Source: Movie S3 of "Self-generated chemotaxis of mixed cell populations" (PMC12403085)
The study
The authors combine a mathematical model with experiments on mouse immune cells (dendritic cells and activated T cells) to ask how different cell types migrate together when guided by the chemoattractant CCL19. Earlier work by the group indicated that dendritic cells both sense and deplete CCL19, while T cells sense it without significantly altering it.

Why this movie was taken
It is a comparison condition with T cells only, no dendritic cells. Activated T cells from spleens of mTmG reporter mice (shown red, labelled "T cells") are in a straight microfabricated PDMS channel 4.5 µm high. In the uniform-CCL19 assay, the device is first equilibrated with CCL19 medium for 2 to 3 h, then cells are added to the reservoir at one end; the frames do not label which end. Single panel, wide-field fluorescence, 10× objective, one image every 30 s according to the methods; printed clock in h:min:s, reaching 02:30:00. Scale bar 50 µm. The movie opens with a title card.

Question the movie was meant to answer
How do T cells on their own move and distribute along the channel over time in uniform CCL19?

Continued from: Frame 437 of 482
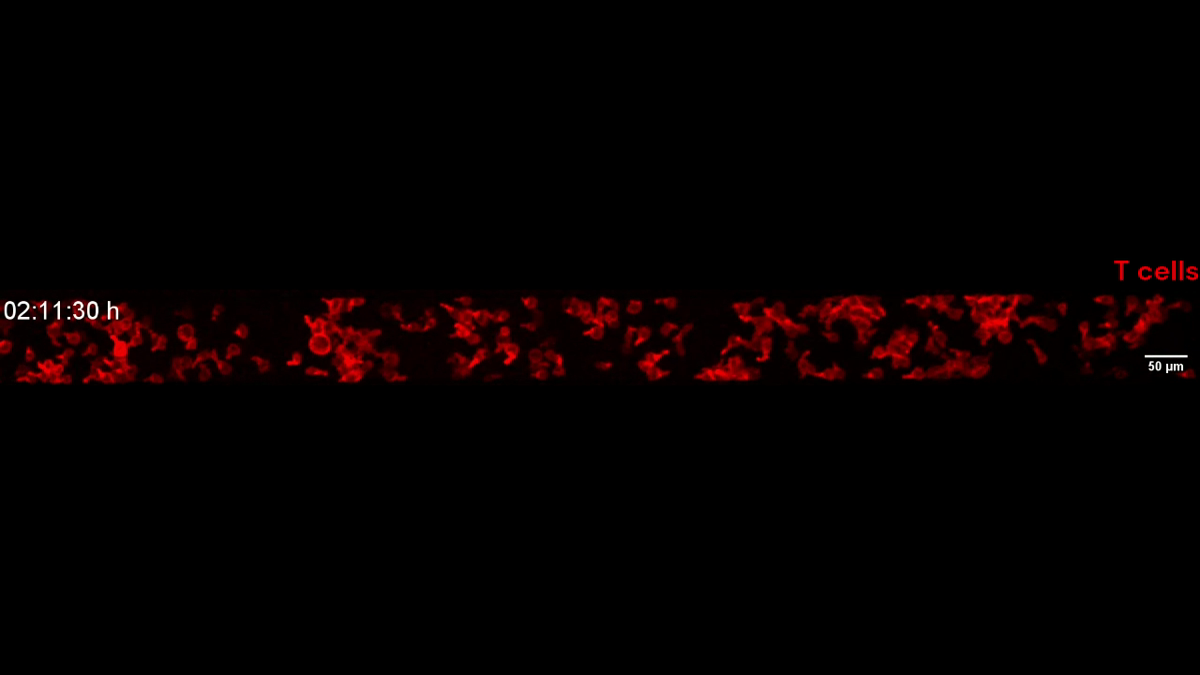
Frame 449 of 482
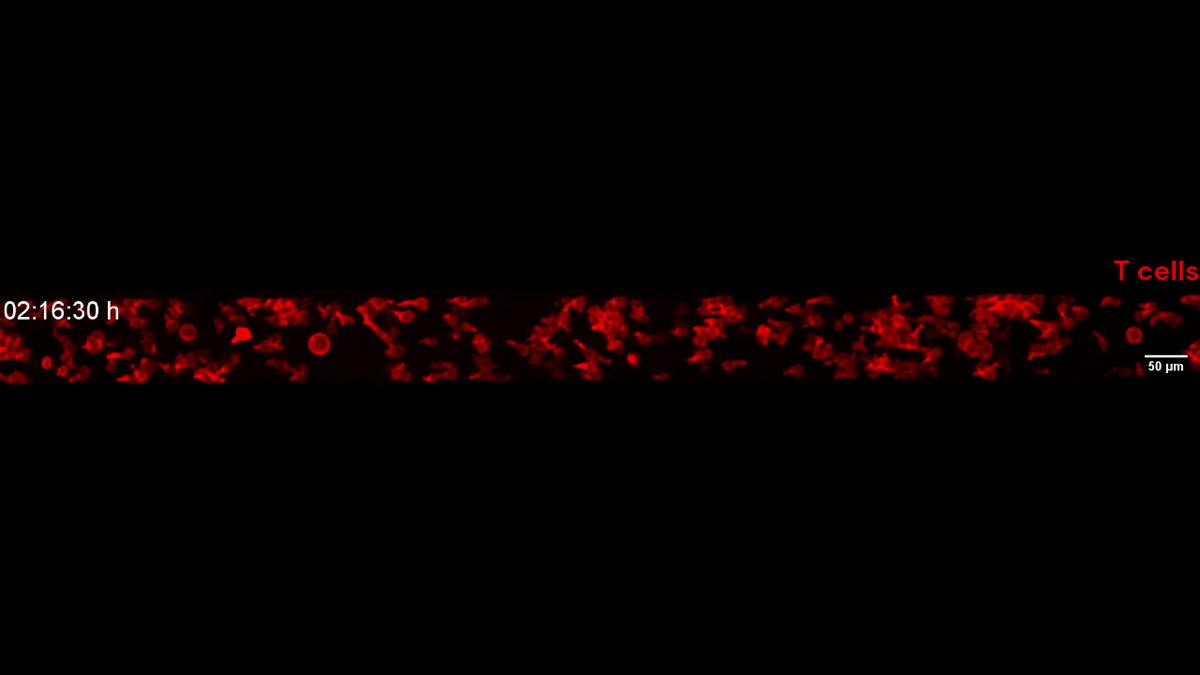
The T cells keep crawling inward while their bands mix and the sparse stretches become less distinct. One unusually bright cell on the entry side can be followed through its neighbours. It covers about 140 µm by 2:16:30, or 28 µm/min, veering to one wall and then returning toward mid-channel. This matches the band speeds, so persistent individual crawling alone can account for band advance.

Farther in, the population briefly forms a column across the channel near 2:14:00. The column opens into branching groups by 2:15:00 and different clusters replace it, again favouring transient contacts over cohesion.

The large round cell stays put and undivided as its surrounding crowd moves on. Near the far end, a crawler draws in its extensions between 2:12:00 and 2:13:30, becomes round and then holds its place, perhaps entering mitosis. Close to the entry, two small round daughters now lie where the bright round cell was being engulfed at 2:09:00, so it has divided. Fixed round cells among moving neighbours keep bulk flow unlikely. The steady inward bias fits persistence plus one-sided supply, but does not exclude weak CCL19 guidance.

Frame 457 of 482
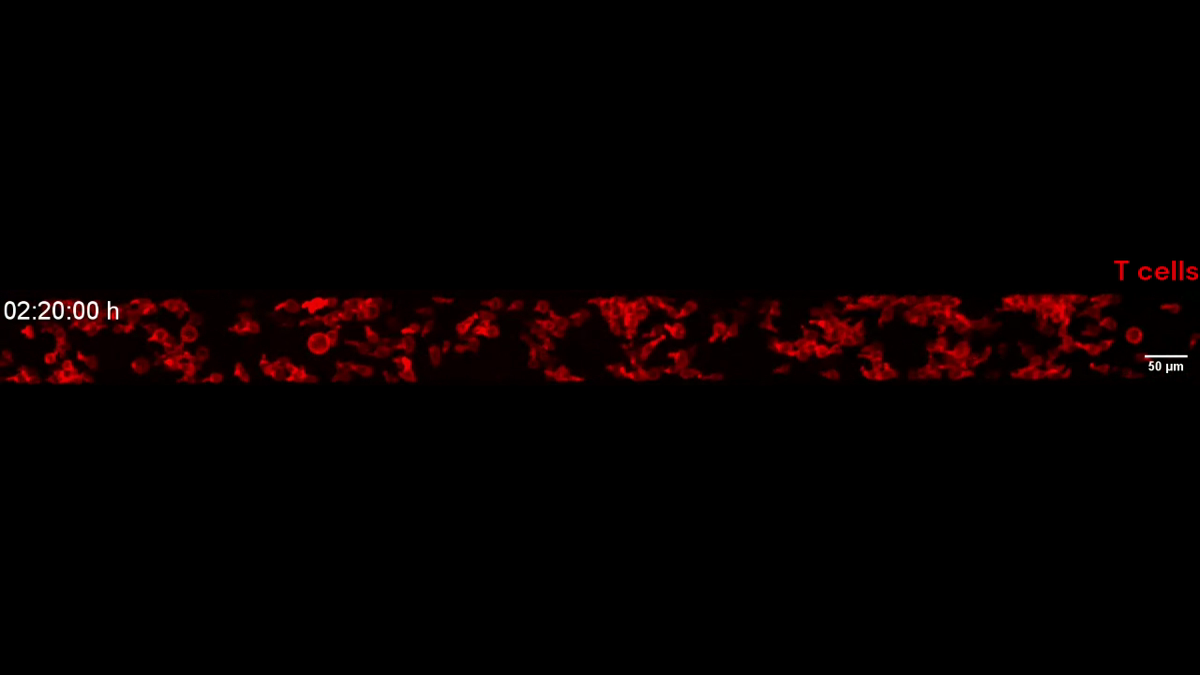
The T cells continue inward without settling into a stable front. The unusually bright cell I followed earlier veers to one wall, passes the large round cell along it and gains about 85 µm in 3.5 min, close to 25 µm/min. A sparse gap in mid-channel shifts at a similar rate, again linking band movement to individual crawling.

Toward the far end, a wall-side clump persists longer than most. It elongates as its front moves on while its rear advances more slowly, and following cells close in behind it. By 2:19:30 much of this region has cells along both walls around an open centre, partly re-bridged by 2:20:00. Wall contact or local crowding may temporarily slow some cells; the rapid reshaping still argues against stable cohesion.

The large round cell, one nearer the entry and one at the far end remain in place, undivided, so crawling rather than bulk flow explains the drift. Beyond the leading clump only scattered cells remain, but this could simply be another gap between bands.

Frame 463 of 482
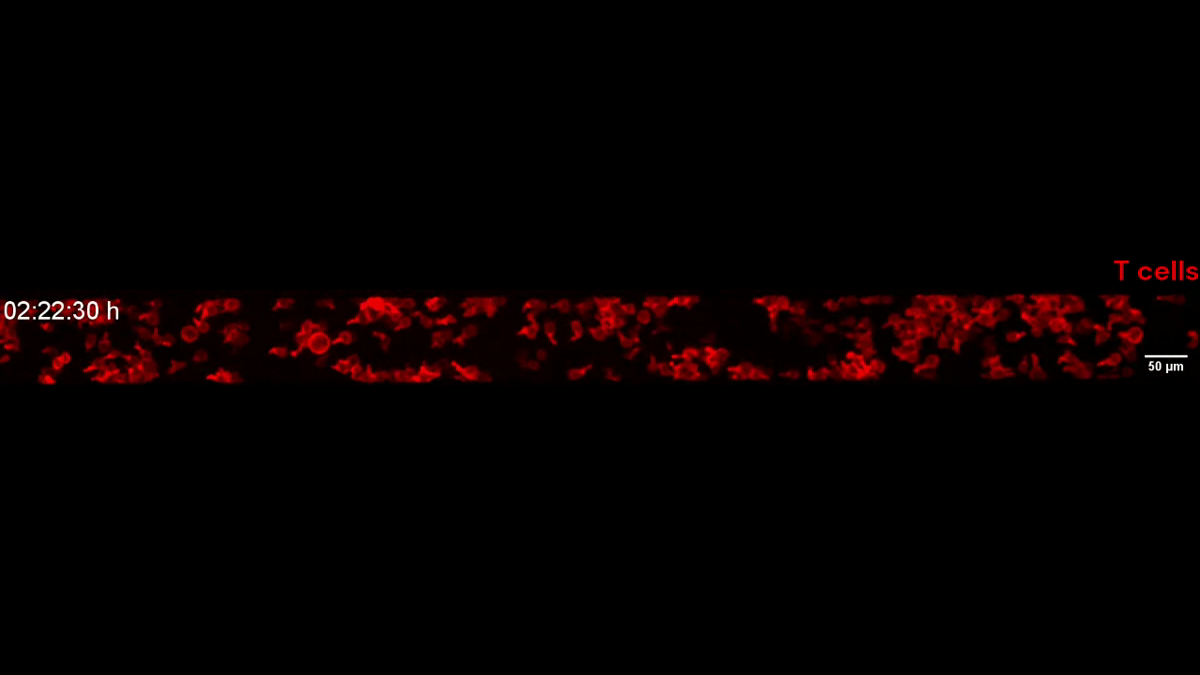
The T cells still stream inward, but the crowd near the far end is compacting because its front advances more slowly than the cells behind it. By 2:22:30 two clumps previously separated by a gap have joined into a broad, irregular crowd reaching the stationary far round cell. Its leading edge gains only about 25 µm in 2.5 min, whereas the bright cell I have been following probably covers about 70 µm along the wall, near 28 µm/min. Contact with the round cell or local crowding may slow the front, though cells at the dim edge of view could be missed.

The mid-to-far cluster settles toward one wall as its rear advances only about 17 µm/min, while its leading cells merge into the crowd ahead, so a band need not move as fast as its members.

Around the large round cell, still undivided, crawlers again split and line both walls, leaving an open centre beyond it. Any shared cue remains untested.

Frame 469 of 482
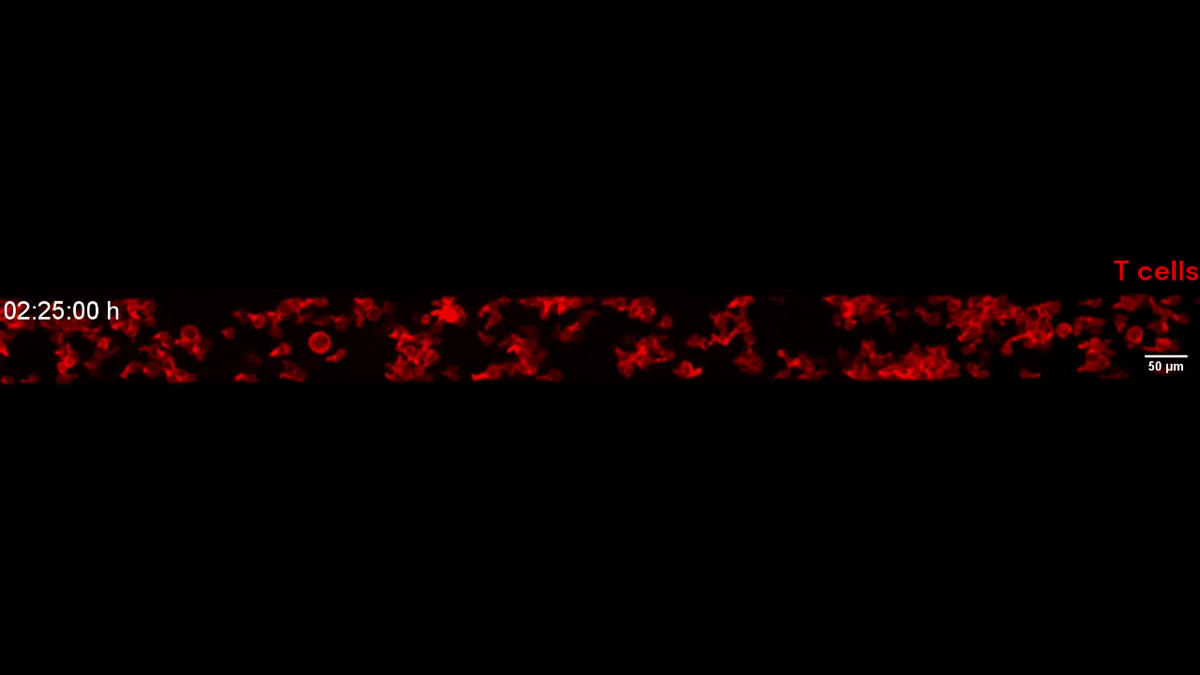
The leading T cells get past the far round cell, so the slowdown I described there was temporary. By 2:25:00 several cells lie beyond that stationary cell, and the compacted crowd has stretched into looser groups. Behind them, a dense clump along one wall lengthens toward the far end while its rear barely advances, consistent with following cells joining it faster than they leave. Local crowding probably slows some cells without permanently jamming the stream.

Beyond the large round cell, the line of crawlers along one wall gives way by 2:24:00 to a cluster reaching toward mid-channel, so wall contact is not a fixed preference. The bright cell leaves the opposite wall and advances about 80 µm, near 32 µm/min, much as before.

The large round cell, the one nearer the entry and the far one all stay put and undivided. The inward bias still fits persistent crawling plus one-sided supply, with weak guidance untested.

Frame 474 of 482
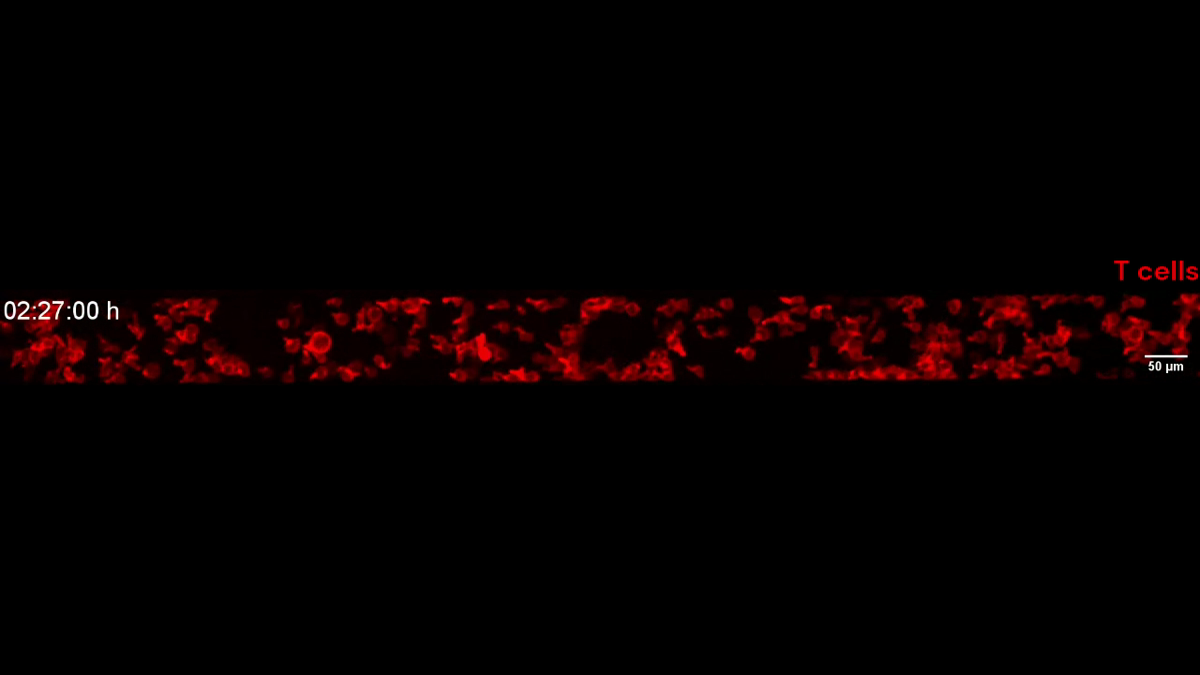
The T cells keep streaming inward as the compact groups open into a more even, porous network. The dense wall-side clump I described as barely advancing thins by 2:27:00 to a narrow line along that wall, with looser cells beside and ahead of it. This supports local crowding that relaxes rather than lasting adhesion. In mid-channel, crawlers surround an open space, and the far round cell is now enclosed by a crowd reaching the edge of view.

The bright cell turns across the channel, gaining only about 40 µm inward while crossing a similar distance toward the opposite wall. Its path speed stays near 29 µm/min, so it reorients without losing motility. A trailing tail is evident at 2:25:30; the cell then looks branched and later elongates again toward that wall. Competing protrusions probably resolve into one front, though overlapping neighbours could contribute. Such sideways turns suggest that individual headings vary within the inward drift.

The large round cell remains fixed and undivided.

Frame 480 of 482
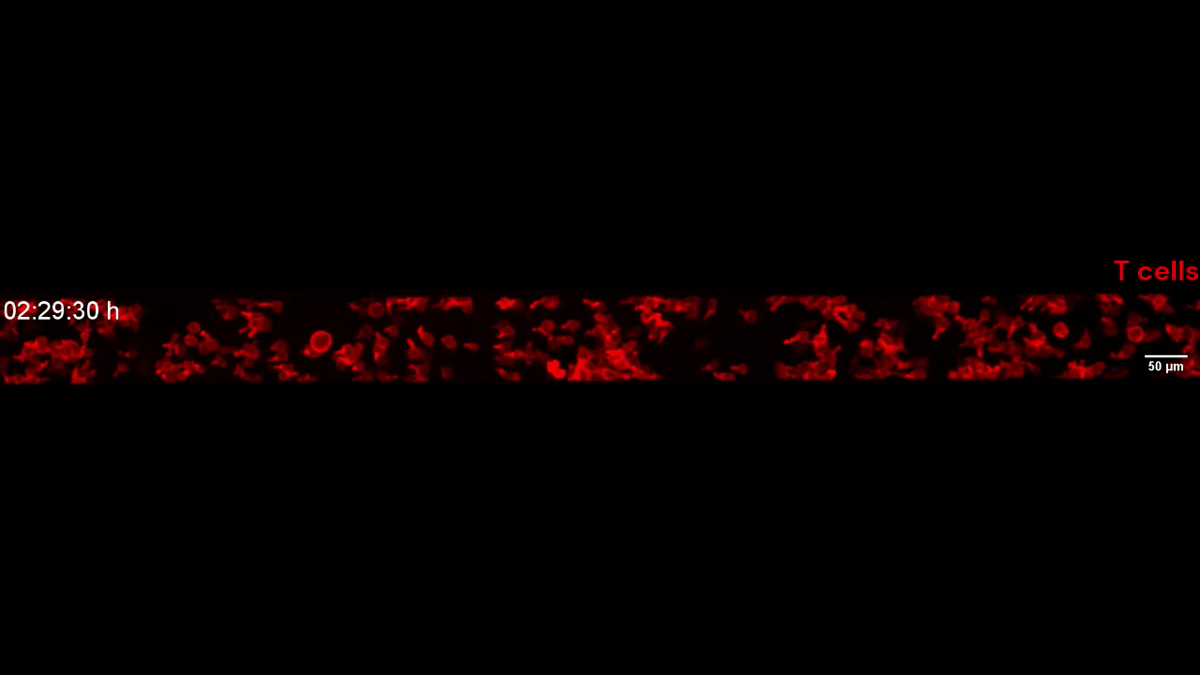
The T cells keep crawling inward and re-forming groups, with no lasting front close to the movie's end. The bright cell completes its turn: it bends into a hook at 2:27:30, reaches the wall by 2:28:00, then swings its narrow rear toward the entry side. It gains roughly 85 µm inward in 2.5 min, about 35 µm/min, so the wall probably redirects its protrusive front without stopping it.

Ahead of it, crawlers close the open space in mid-channel by 2:29:00 and build a dense crowd, while the far wall-side line breaks into separate groups. This supports continual exchange rather than cohesion.

The stationary round cell on the entry side of the large one divides: it becomes two-lobed by about 2:27:30 and by 2:29:30 has left two small, separate daughters. The large round cell remains fixed and undivided. Loosening neighbours expose the far round cell and another round cell beside it, perhaps newly rounded or previously hidden.

T cells thus occupy the whole view in shifting clumps. One-sided supply and persistence can explain their inward drift; weak guidance remains untested.

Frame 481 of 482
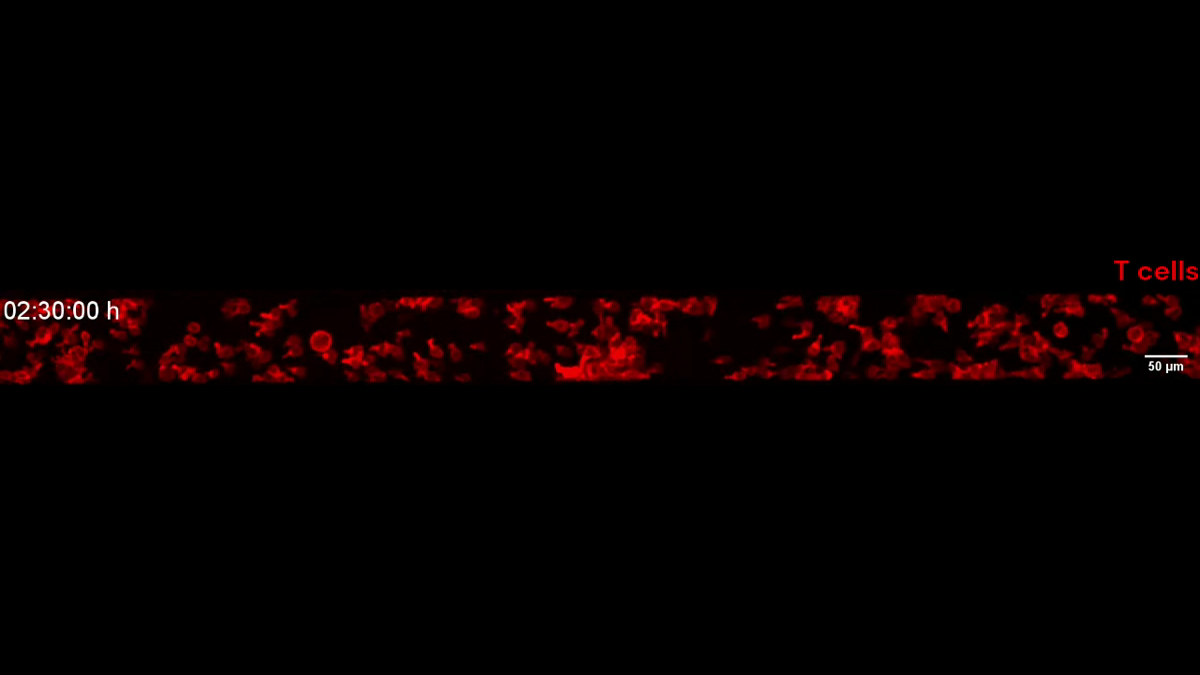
The T cells end the movie still crawling inward, spread through the whole view in changing clumps. Over these 30 s, a clump near the entry shifts roughly 13 µm inward, about 25 µm/min, and changes outline. A neighbouring cell with a round body and thin tail hardly moves, so cells in one crowd still advance unequally. The bright cell probably lengthens along the wall inside the mid-channel crowd, where its edges blur into those of its neighbours.

The two small round cells on the entry side of the large one have not moved. They occupy the place of the round cell that has just divided, so they are its daughters, and still being rounded is expected this soon after cleavage. The large round cell and both far round cells also stay put.

Overall, T cells alone disperse as shifting bands without a lasting front. The inward bias was strongest near the entry from the start and reached the far end only as the channel filled, while some cells always ran the other way. That pattern fits persistent crawling and one-sided supply; with CCL19 unmeasured, weak guidance stays open.

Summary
Activated T cells crawl as polarised, confined individuals at about 20–25 µm/min. CCL19 probably stimulates them through CCR7, but signalling was not imaged and no condition without CCL19 was shown. At 0:00, thirty to forty cells were already scattered along the channel. About sixty were present by 25 min, and crowds near the entry then dispersed until about 50 min. Further influx, with a small contribution from division, raised the count to roughly ninety by 1:15:00 and well over a hundred by 1:40:00. Near the entry nearly all cells crawled inward from the start, but in the far third as many headed back as inward for the first 50 min. The bias spread there as the channel filled. Dense bands and sparse gaps shifted inward at about 20–30 µm/min; one band advanced roughly 400 µm between 1:47:30 and 2:03:00. Bands repeatedly split, slowed in crowds and re-formed. Cells passing in opposite directions, and fixed round cells, argue against bulk flow. By 2:30:00, shifting clumps filled the view.

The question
T cells alone are highly motile and spread throughout the channel, becoming denser and clumpier without one lasting, compact front. In the group's companion recording with dendritic cells, T cells instead concentrate into one peak that travels close behind the dendritic cell front. Here the net inward drift is strongest near the supply and coexists with returning cells, as expected for persistent random crawling fed from one end. Human T cells also respond to CCL19 mainly by chemokinesis (PMC8033042). Weak guidance is not excluded, because CCL19 was not measured and initial entry was missed. The movie answers the question well for distribution and movement, less for mechanism. Frame 121 shows the dispersed start and frame 301 the influx with sparse gaps; frames 416 and 429 show moving bands, and frames 463 and 481 the filled channel.

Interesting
1. Pulsed bands without cohesion. Density bands advance at the speed of single cells while their members rearrange, suggesting traffic-like waves from uneven entry and local slowing. Their presence is fairly certain, the cause is not. Controlling loading, and comparing no CCL19 or blocked LFA-1, would separate supply, guidance and adhesion.

2. A large round cell that stops for good. A two-lobed cell crawls in, rounds up by 2:02:30 and stays, undivided, to 2:30:00. It is about 23 µm across against 16–17 µm for other round cells, roughly twice the volume under a fixed ceiling. Binucleate, polyploid or mitotically arrested are guesses; DNA and phospho-histone H3 labelling would distinguish them.

3. Division within the stream. At least ten round cells divide in place. Several cleave 20–25 min after rounding up, but one near the entry waited about 50 min. In other cells a roof below 5 µm prolongs mitosis by hampering spindle assembly (PMC7423972), so the 4.5 µm channel may do the same here. One daughter pair stayed rounded for about 15 min before probably crawling off. Imaging chromatin in channels of different heights would test this.

